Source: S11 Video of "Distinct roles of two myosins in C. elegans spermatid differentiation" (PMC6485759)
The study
The authors dissect spermatocytes from male C. elegans, culture them on slides and film them live through meiosis and spermatid differentiation. In this process, cell contents are sorted between the haploid spermatids and a shared leftover compartment, the residual body. They test what myosin motors do in it, using mutants.

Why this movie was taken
It is the mutant half of a comparison with him-5 control cells. It starts with two connected secondary spermatocytes from an nmy-2(ne3409);him-5(e1490) male. nmy-2 encodes the non-muscle myosin II heavy chain; ne3409 is temperature-sensitive and the cells are kept at 25°C, where the protein is nonfunctional. The him-5 mutation is used because it gives many males. Panels: top left, transmitted light; top right, Histone::GFP (green, chromosomes); bottom left, MitoTracker Red (mitochondria); bottom right, merge of all three. Spinning-disk confocal, focused on the middle section of the cells, one frame every 30 s for about 30 min; the printed clock reads h:min:s. Scale bar 5 µm.

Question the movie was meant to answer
Where do mitochondria and chromosomes go as these cells divide and differentiate without working myosin II?

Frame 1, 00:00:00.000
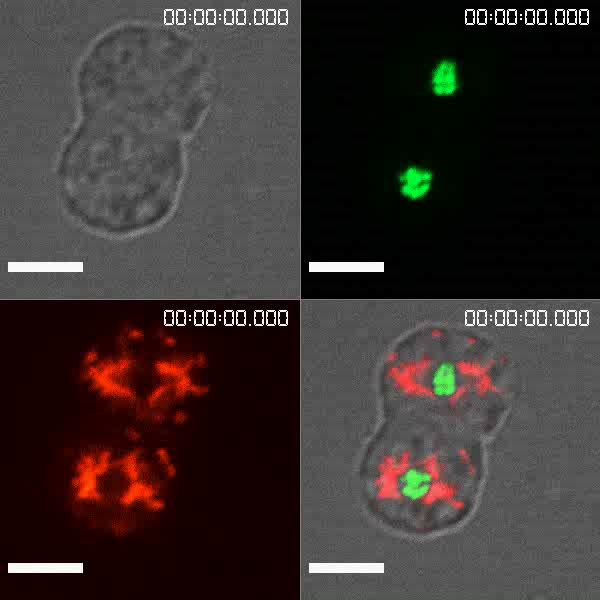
This is a pair of sister secondary spermatocytes, each about 8–9 µm across, caught before their second meiotic division. In normal C. elegans males, this division segregates sister chromatids to give four haploid sets. Cytokinesis is often incomplete [PMC2720455], so the haploid cells stay connected and sort their contents. Chromosomes, mitochondria and sperm-specific organelles stay in the budding spermatids, while ribosomes, actin and microtubules go to the residual body [PMC8021524]. Myosin II (NMY-2) normally contracts actin at the cortex and cleavage furrow. Since these cells lack working NMY-2, the movie asks whether chromosomes and mitochondria can still separate and reach spermatids without that contraction.

Both cells have entered meiosis II but have not begun anaphase. In one, Histone::GFP forms a side-on plate of two parallel rows, probably the paired sister chromatids lined up at metaphase II, so its unlabelled spindle should lie across the plate, roughly parallel to the waist. In the other, separate chromosomes show in a rounder group, as expected of a plate seen at a tilt. The mitochondria form branched clusters flanking the chromosomes and leave a clear zone around them, probably because the spindle excludes them. A few lie scattered toward the cortex and neck. The cells meet at a broad waist. Transmitted light cannot show whether cytoplasm is continuous there, but a wide connection would fit incomplete cytokinesis at meiosis I. Neither cell shows a new furrow or bud.

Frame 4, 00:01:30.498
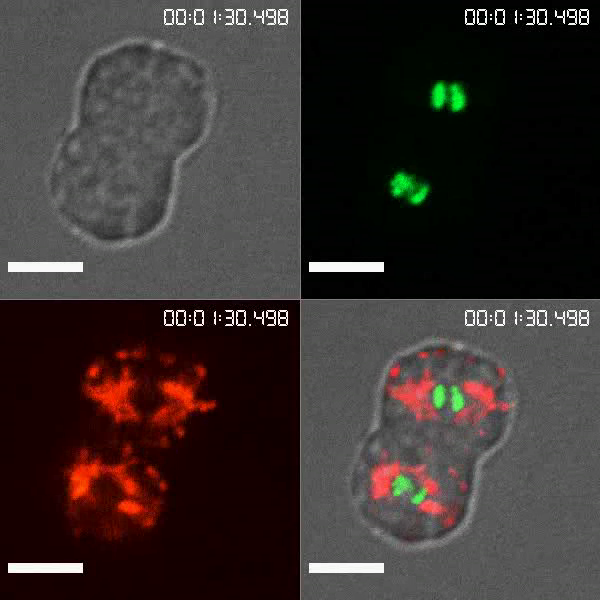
Both cells enter anaphase II, almost in step. Each chromosome mass stays compact through the first minute, then splits within a single 30 s interval into two sets of Histone::GFP, now about 1.2 µm apart. The trigger is probably APC/C-driven separase cutting the remaining cohesin, which frees sister chromatids for spindle microtubules to pull apart. This start does not need working NMY-2, as expected for a microtubule-driven step. The near-synchrony could reflect shared cytoplasm or simply sisters on the same timetable.

The direction of separation now reveals the spindle axes: roughly parallel to the waist in one cell, oblique in the other. In both, the main mitochondrial clusters lie beyond the chromosome sets, toward the presumed poles. Mitochondria were therefore already largely partitioned to the two sides before anaphase, and they rearrange only slightly here, so each chromosome set is heading toward a mitochondrial cluster. Neither cell shows a clear new furrow.

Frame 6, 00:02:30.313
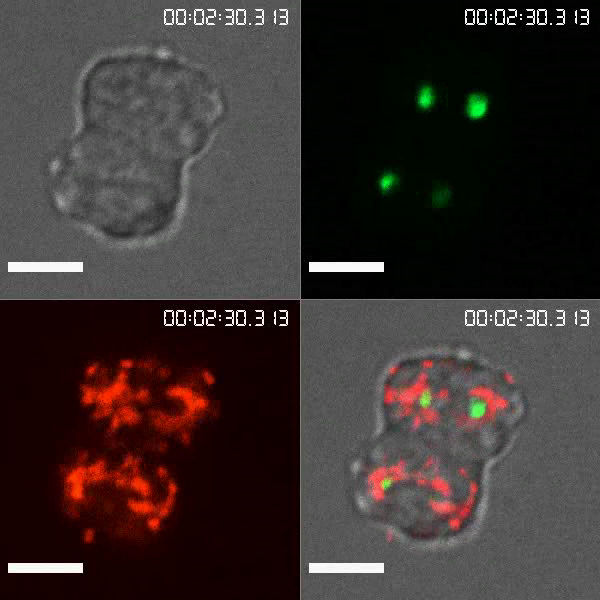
Anaphase II proceeds in both cells, and the microtubule spindle is carrying the chromosomes into the waiting mitochondria without working NMY-2. In each cell the two Histone::GFP sets move apart at a fairly steady pace, about 1.1 µm per 30 s, reaching roughly 3.5 µm. This probably combines poleward movement with spindle elongation. The sets also become smaller and rounder, as expected when chromosomes converge near the poles. One set in the waist-oblique cell fades, most likely because a tilted spindle carries it out of the focal plane.

Mitochondria now lie around the sets as well as beyond them, one cluster forming a crescent around its chromosomes. Since the clusters move little, the chromosomes mostly travel into them. Some mitochondria still span the space between the sets in the oblique cell, so partitioning is incomplete.

Small bulges appear at the cortex near some spindle ends. Their cause is uncertain, but neither cell shows a clear furrow between its chromosome sets.

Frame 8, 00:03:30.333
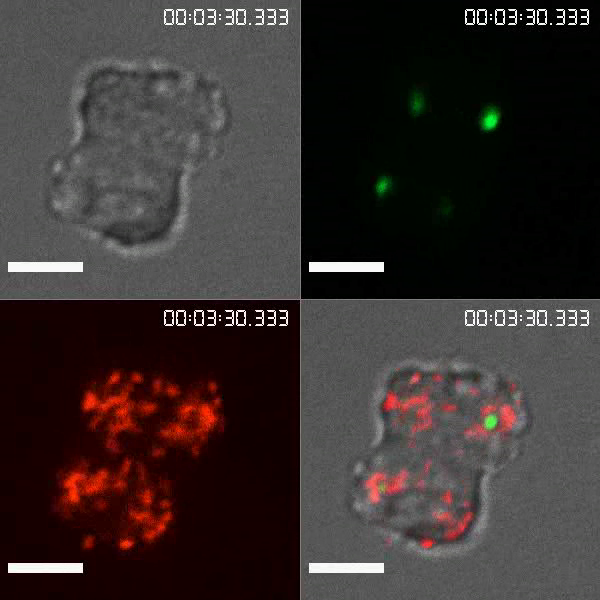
Both cells are now in late anaphase II, and the spindles are still separating the chromosomes, but more slowly. The Histone::GFP sets go from about 3.5 to 5 µm apart in the cell whose spindle runs along the waist, and from about 3.6 to 4.5 µm in the oblique cell, with most of the gain in the first 30 s. The slowing probably means the chromosomes are near the poles and only spindle elongation remains. One set in the waist-parallel cell dims as well, most likely by leaving the focal plane.

Mitochondrial partitioning improves without NMY-2. In the oblique cell, the mitochondria spanning the midzone thin out, leaving two clusters with a few stragglers; in the other, the crescent closes around its chromosomes. Spindle microtubules could be clearing the midzone, though drift out of focus could contribute.

Bulges enlarge at one spindle end of each cell, in the oblique cell at the end nearer the waist, perhaps where the cortex is weak. Neither cell shows a clear furrow, so segregation is outpacing any cytokinesis.

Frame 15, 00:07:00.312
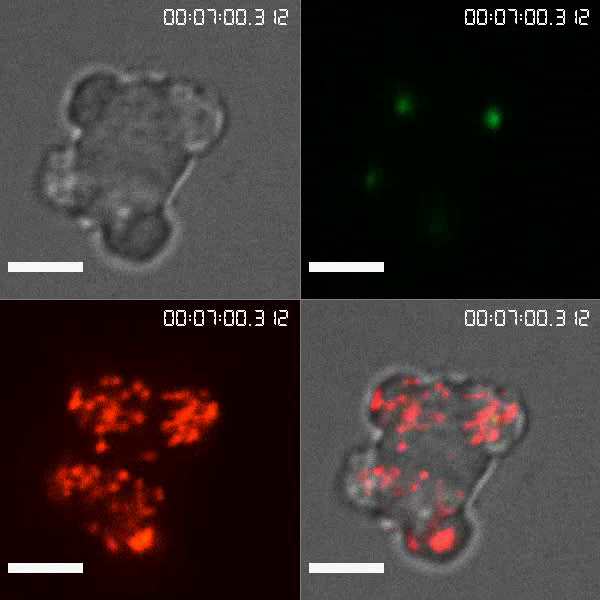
Spindle elongation is nearly finished and the cells change shape instead, pushing out a lobe at each of the four spindle ends. The Histone::GFP sets gain only about 1 µm, to roughly 6 µm apart in the waist-parallel cell and 5.3 µm in the oblique cell, and sit toward the inner side of the lobes.

The oblique cell's outer lobe narrows at its base between about 5 and 6 min and holds a dense mass of mitochondria; stragglers still trail inward. The mass appears within one interval at 5:00, just as one chromosome set of the waist-parallel cell brightens and its sister dims, so a focal shift probably revealed part of it rather than mitochondria suddenly gathering. The waist-parallel cell thins out the mitochondria in its midzone, leaving two main clusters with a few stragglers between them.

Because every pole bulges, a pole-linked process now seems likelier than my earlier idea of local cortical weakness. Actin assembly, microtubule pushing or residual NMY-2 activity could drive it. No furrow cuts between sister chromosome sets, whereas in this study's him-5 control a furrow pinches each cell between its two mitochondrial clusters. Its absence fits loss of NMY-2, which is thought to drive this incomplete furrow [PMC8021524]. One side of the old waist has straightened. The lobes therefore surround a mitochondria-poor centre resembling a residual body, though its cytoplasmic continuity is unproven.

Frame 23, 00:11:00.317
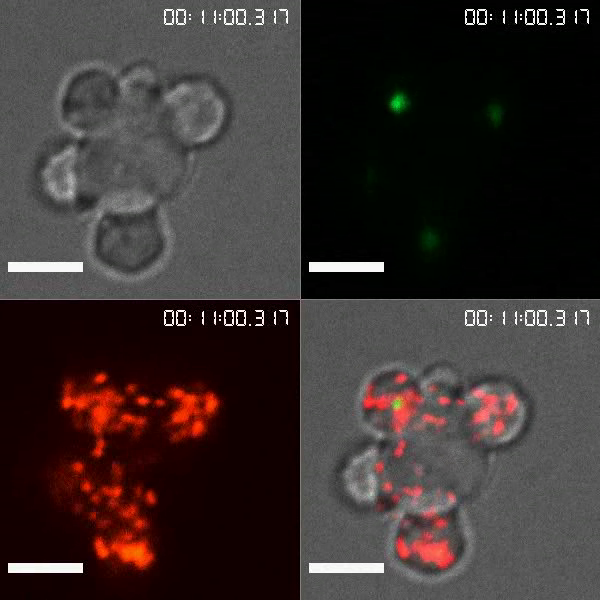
The cells now turn the four lobes into distinct rounded buds, each about 4 µm across, with a narrow base on a central body. Bud formation therefore doesn't require NMY-2, assuming the mutant protein is fully inactive. The buds look round by 8:30, partly because a focal shift then sharpens them, and change slowly afterwards, while the Histone::GFP sets end about 6.5 and 5.7 µm apart. Myosin VI (SPE-15) is a plausible driver: it is unlabelled here, but in another nmy-2 movie from this study it gathers at the bud bases.

Mitochondrial sorting lags behind bud shape. Dense clusters occupy three buds, but many mitochondria persist in the centre, and a few bridge the waist-parallel cell's sister buds. The oblique cell's inner bud appears depleted, but its mitochondria and chromosomes blur together, favouring defocus over loss.

No furrow divides the centre, consistent with one shared residual body. By 8:30 it also extends a bleb between the waist-parallel cell's sister buds. The bleb grows to about 2 µm without visible Histone::GFP, possibly where the cortex is weak. In the other nmy-2 movie each cell also bulges between its sister buds, so this may be residual cytoplasm pushing out rather than a chance event.

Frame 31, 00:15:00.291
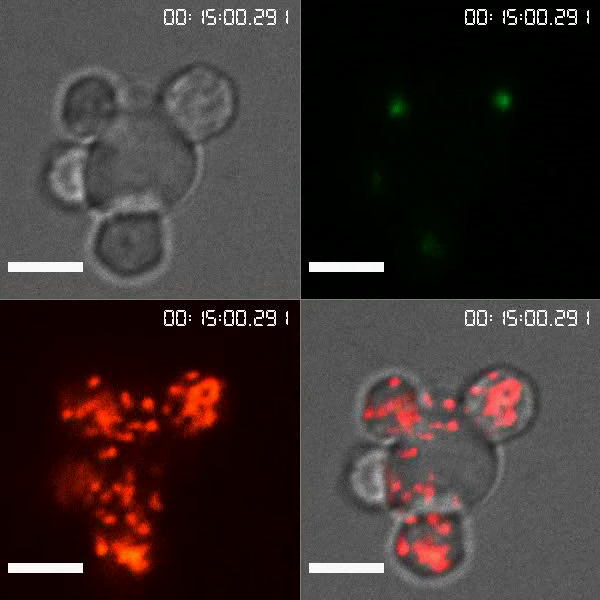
The shared centre now rounds up into a smooth body about 7 µm across, while the buds stay attached to it. With no visible boundary between the former cells, this strengthens the case for one common residual body, rounded probably by surface tension and internal pressure. The bleb between the waist-parallel cell's buds loses contrast after about 13:30, but a faint outline stays in place, so it is more likely slipping out of focus than retracting.

Mitochondrial sorting advances unevenly. The waist-parallel cell's far bud, the one away from the oblique cell's buds, swings outward, widening the chromosome spacing to about 7 µm. Its mitochondria compact into a partly ring-like mass near its chromatin, and the stragglers leading into its base thin out. Its brighter Histone::GFP probably reflects better focus.

Elsewhere, many mitochondria persist in the residual body, mostly toward one side, and barely move. Budding has therefore gone further than mitochondrial clearance. Loss of NMY-2 may impair this sorting, but that requires comparison with the him-5 control.

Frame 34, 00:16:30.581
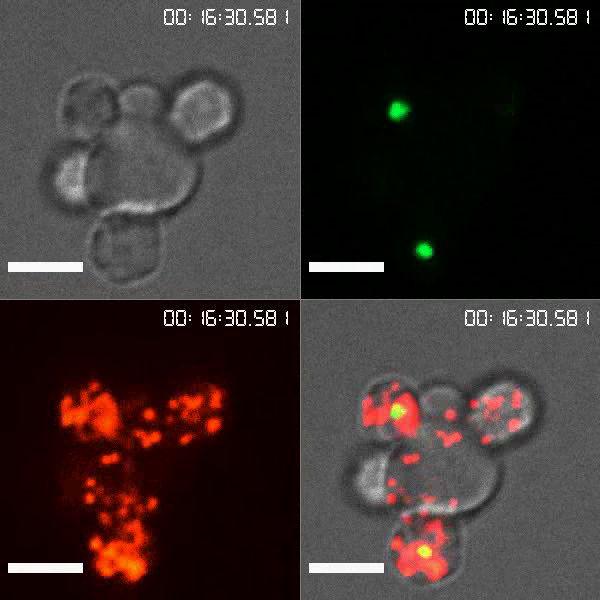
The budding figure is essentially stable here. Nothing moves appreciably until 16:00, then all panels change at once by 16:30, which indicates a shift in focal plane rather than a biological event.

The new plane shows how well two buds have sorted their contents: the oblique cell's outer bud and the waist-parallel cell's adjacent bud, the one beside the oblique cell's inner bud. In both, Histone::GFP is a bright, compact spot about 1 µm across, nested within a dense mitochondrial mass. Its earlier dimness there was therefore mainly defocus, and the chromatin is tightly condensed, as expected of a haploid spermatid nucleus. The waist-parallel cell's far bud nearly loses its chromatin signal and its mitochondria look sparser, but this is probably just a different slice through it.

The bleb between the sister buds is sharp again, nearly 3 µm wide, with no visible chromatin and few mitochondria, confirming that it had only left focus. Mitochondria still lie within the residual body's outline at this second depth, strengthening the evidence for incomplete clearance, although whether NMY-2 loss causes it still needs the control.

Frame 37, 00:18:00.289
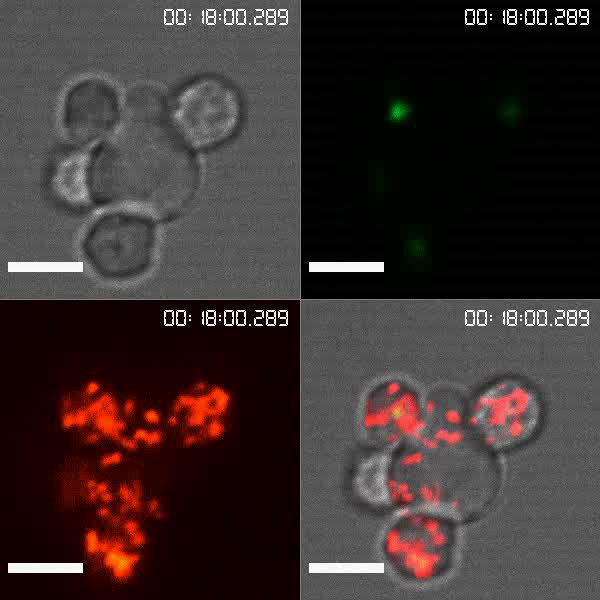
The budding figure holds steady, with all four buds still attached to the shared residual body. Most of the change comes by 17:00, across all panels, as the focal plane shifts again. This slice supports the earlier reading that the waist-parallel cell's far bud had not lost its contents: its Histone::GFP spot returns faintly and its mitochondria look dense again, while the chromatin in its sister and in the oblique cell's outer bud dims. Faint, diffuse Histone::GFP and MitoTracker signals also lie in the oblique cell's inner bud. Each bud therefore probably holds one haploid chromosome set and some mitochondria, so chromosome delivery has succeeded without working NMY-2.

The mitochondria within the residual body's outline barely move between 17:00 and 18:00. They are clustered near the bases of the oblique cell's buds and the bleb, as if transport into the buds has stalled or become very slow. Lost myosin-driven flow or premature narrowing of the bud necks could explain this, but neither is shown here. No bud detaches.

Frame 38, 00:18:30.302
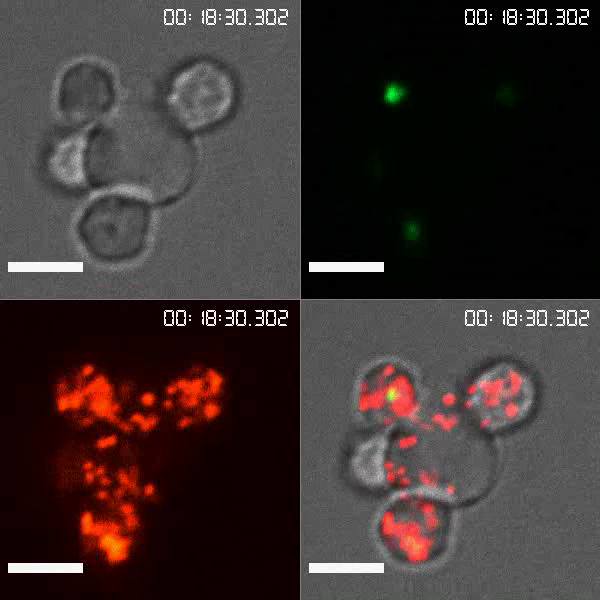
The residual body and its four buds keep their arrangement, and the whole group shifts about 1.2 µm as a unit, which is drift and says nothing about sorting. The bleb between the waist-parallel cell's sister buds loses contrast within 30 s, but a faint trace of it remains. Histone::GFP brightens in the waist-parallel cell's adjacent bud and the oblique cell's outer bud while it dims slightly in the far bud, so a change in focus or tilt accompanies the drift and probably hides the bleb. Nothing shows it collapsing.

The mitochondria at its base support this. A round one and a neighbouring cluster keep their positions relative to the buds, with no sign of being pulled inward or released; only a smaller one within the bleb dims.

The other residual-body mitochondria also stay in place, and the waist-parallel cell's chromosome sets remain about 7.4 µm apart. Sorting thus still looks stalled, and no bud detaches.

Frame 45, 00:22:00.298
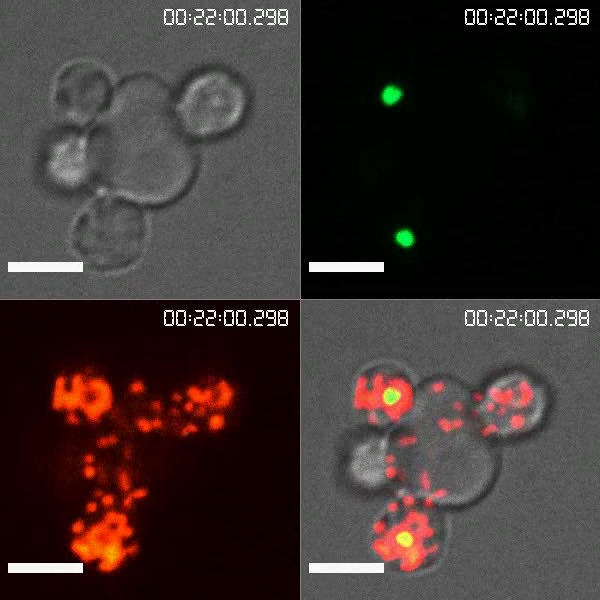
The budding figure is changing little, and two of its buds now show the most spermatid-like organization so far. Between 19:00 and 19:30 a focal shift brightens Histone::GFP into compact spots in the waist-parallel cell's adjacent bud and the oblique cell's outer bud. In the first, the mitochondria form a ring whose hollow holds the chromatin; in the second, they cluster around it. *C. elegans* spermatids normally pack mitochondria around a condensed nucleus, so this arrangement apparently doesn't require NMY-2.

The bleb between the sister buds reappears and broadens to a nearly 4 µm lobe continuous with the residual body. It now contains a few mitochondria but no visible chromatin, making it part of the residual compartment rather than a fifth spermatid.

After 19:30, in a steady plane, the residual-body mitochondria barely move, supporting stalled sorting. The buds do move: the waist-parallel cell's far bud shifts outward by roughly 0.6 µm, perhaps pushed by the lobe, and from about 20:30 the oblique cell's outer bud tilts about 0.5 µm toward its sister. No bud visibly detaches.

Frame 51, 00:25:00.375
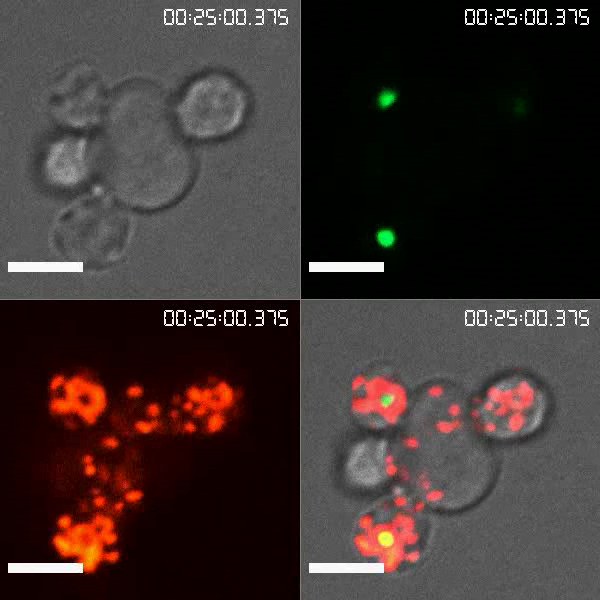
The oblique cell's outer bud keeps swinging around its base, another 1.2 µm or so sideways toward its sister bud, at a gradual pace. Its Histone::GFP spot and surrounding mitochondria move with it as a unit, while the other buds move much less, so this is not whole-group drift. The bud's connection therefore bends easily, probably because it is now narrow. Residual-body swelling or a loosening contact with the slide could push or free it. It still touches the residual body, so separation is not shown.

The lobe between the waist-parallel cell's buds blends into the residual body, which becomes a smoother, elongated ovoid. Surface tension could do this without NMY-2, and it further supports shared cytoplasm.

Most residual-body mitochondria keep their positions despite the swing, so sorting still looks stalled. The waist-parallel cell's adjacent bud shows slightly dimmer, irregular chromatin after 23:30, but its outline blurs too, favouring local tilt or defocus over chromatin decondensation.

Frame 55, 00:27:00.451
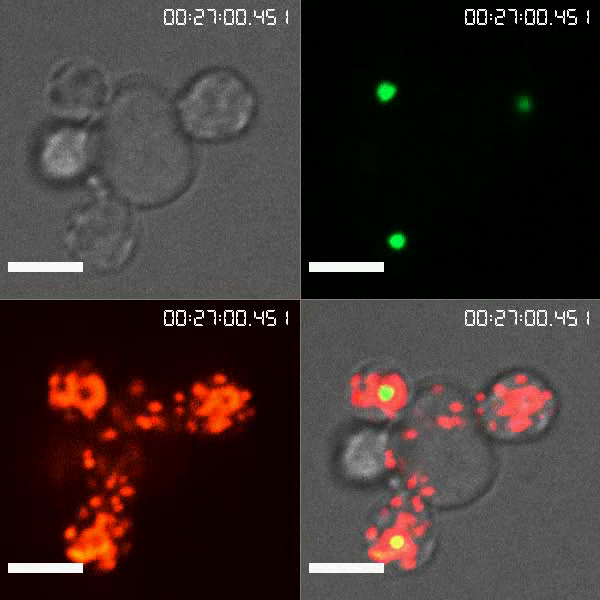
The oblique cell's outer bud reverses and swings back from its sister, its Histone::GFP spot shifting about 0.7 µm with its mitochondria. The inner bud also moves about 0.5 µm the other way, so the distance between the two grows by roughly 1 µm. A bright speck that already lay between their bases becomes a short pair of specks, possibly stretched membrane. The bud still abuts the residual body, so this looks like a flexible attachment rocking rather than abscission.

The waist-parallel cell's adjacent bud regains a bright, round Histone::GFP spot inside its mitochondrial ring, supporting my reading that its chromatin never decondensed. Its far bud's chromatin also returns by 27:00, among denser mitochondria that now include a small ring. A shift in depth probably explains this, but it confirms that this bud keeps its chromosomes and may share the spermatid-like arrangement.

More mitochondria appear at the base of the swinging bud at 26:30, just as its outline fades. That timing favours tilt exposing them over renewed transport. Others in the residual body hardly move, so sorting still looks stalled.

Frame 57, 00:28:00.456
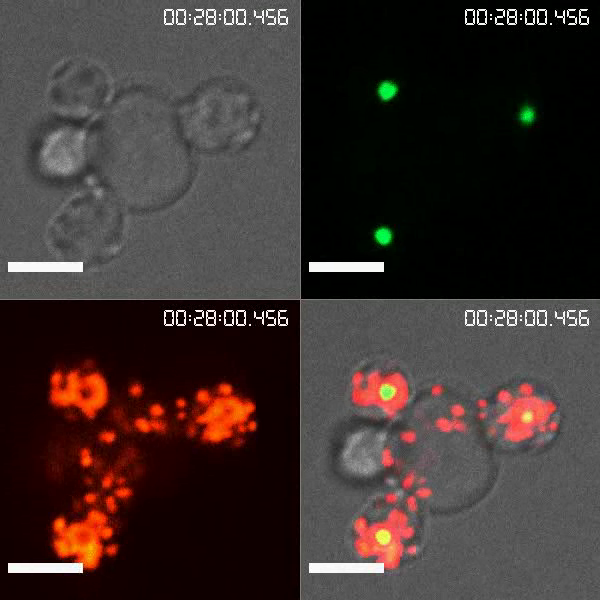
The buds pivot on the residual body, and the oblique cell's outer bud changes direction again. Its Histone::GFP spot moves about 1 µm back toward its sister, mostly by 27:30, and its mitochondria go with it. The bud is rocking to and fro, not progressing steadily toward detachment. The waist-parallel cell's far bud swings too, carrying chromatin and mitochondria about 0.8 µm along the residual body's flank. Its brighter Histone::GFP probably reflects a better slice through the condensed nucleus.

The residual body hardly changes length, staying close to 8 µm, so its reshaping is unlikely to be swinging the buds. Loose contact with the slide or fluid flow is a better guess. None of this requires NMY-2.

Mitochondria at the reversing bud's base stay behind as its main cluster shifts, so they lie near the pivot and are not being carried in. Others in the residual body barely move. Sorting still looks stalled, and no bud visibly detaches.

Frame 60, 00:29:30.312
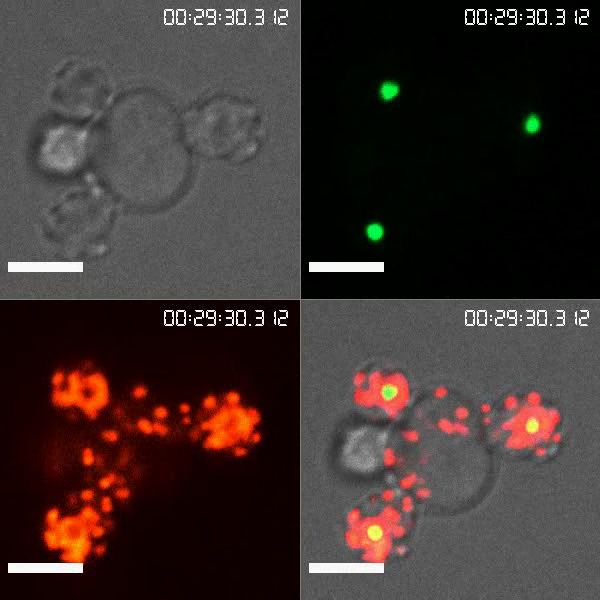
The buds keep pivoting on the residual body while its contents stay put. The oblique cell's outer bud moves its condensed chromatin and surrounding mitochondria about 0.6 µm farther toward its sister at a gradual pace. The mitochondria at its base barely follow, so this is bending at a flexible neck rather than cargo entering the bud. The waist-parallel cell's far bud carries its chromatin about 0.7 µm farther along the residual body's flank, mostly after 29:00, when its Histone::GFP also brightens, probably through tilt. The residual body keeps its smooth, rounded shape. Loose contact with the slide or a small flow could swing the buds passively.

After nearly 30 min without working NMY-2, three buds clearly hold a compact chromosome set among dense mitochondria; the oblique cell's inner bud lies out of focus, so its contents remain less certain. About 15% of the MitoTracker signal in this plane still lies within the residual body's outline, and no bud visibly detaches. In this study's him-5 control movie, only a rare mitochondrion (0–4% of the signal) remains in the newly expanded residual bodies. Chromosome delivery and budding thus largely proceed without NMY-2, while mitochondrial clearance stays incomplete. The contrast fits a role for NMY-2 in clearance, but it rests on one cell pair of each genotype.

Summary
Spermatid formation couples meiosis II to cell-content sorting: the spindle delivers chromosomes, then buds form around them, and unwanted material stays in a residual body. Here, two connected secondary spermatocytes start at about metaphase II, with chromosomes flanked by mitochondria (0:00). Both enter anaphase II by 1:30, and their Histone::GFP sets move into the mitochondrial clusters, probably carried by microtubules, reaching about 5–6 µm apart by 7:00. No furrow cuts between sister sets, although one forms in the him-5 control. Instead, lobes form at all four spindle ends and round into necked buds by about 8:30–11:00. The centre becomes one smooth, apparently shared residual body by 15:00, with a chromatin-free bleb that broadens and merges back into it (about 8:30–25:00). Mitochondria gather around the condensed chromatin in buds, but many stay in the residual body and barely move after 15:00. One bud rocks to and fro from about 20:30 and another swings along the residual body, yet none visibly detaches by 29:30. Repeated focal shifts limit what brightness changes can tell us.

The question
Without working NMY-2, chromosomes separate and reach the buds, while mitochondria sort only partly. At 29:30, three buds hold compact Histone::GFP spots within dense mitochondria. The oblique cell's inner bud stays mostly out of focus; a dim chromosome set lies at its base at 7:00, so its chromosomes are probably there too. Roughly 12–16% of the in-plane MitoTracker signal lies within the residual body's outline from 11:00 to 29:30, though some near its edge could belong to overlapping bud necks. In the study's him-5 control movie, a furrow first pinches each cell, then residual bodies expand almost free of mitochondria (0–4% of the signal). In the current model, NMY-2 drives that incomplete furrow and supplies the force for residual-body expansion, while myosin VI drives budding [PMC8021524]; the mutant's missing furrow and incomplete clearance, with budding intact, fit this. The movie answers the question partly: chromosome destinations are fairly clear, mitochondrial destinations are mixed, and spermatid release goes unseen. One cell pair per genotype, in single planes, cannot show how often clearance fails.

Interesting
1. Leftover mitochondria stay on the residual body's bud-facing side, leaving its opposite side nearly empty (16:30–29:30). They may be anchored, or stranded when bud necks narrowed. In another nmy-2 movie of this study, myosin VI gathers at the bud bases, so it could do either. The asymmetry is fairly certain in these planes; its cause is a guess. Full z-stacks with labelled actin, SPE-15, microtubules and neck membranes, plus photobleaching of a cytosolic marker to test neck continuity, could separate these ideas.

2. Mitochondria form a ring around the chromatin in one bud of the waist-parallel cell, the one beside the oblique cell's inner bud, seen clearly from 19:30 when it comes into focus. A perinuclear scaffold or simple crowding around the nucleus and centrioles could shape it. The ring is clear; its time of formation and mechanism are unknown. Labelling centrioles and microtubules and depolymerizing microtubules after budding would test this.

3. A bleb grows between sister buds without chromatin, then merges into the residual body. It may mark a weak cortex, or be residual cytoplasm pushed out where a furrow-driven residual body would normally expand. Similar lobes appear between sister buds in another nmy-2 movie of this study and later merge, which favours the second idea. The merging is fairly certain; the cause is a guess. Comparing lobe frequency and timing with controls, with membrane and actin markers, would test it.

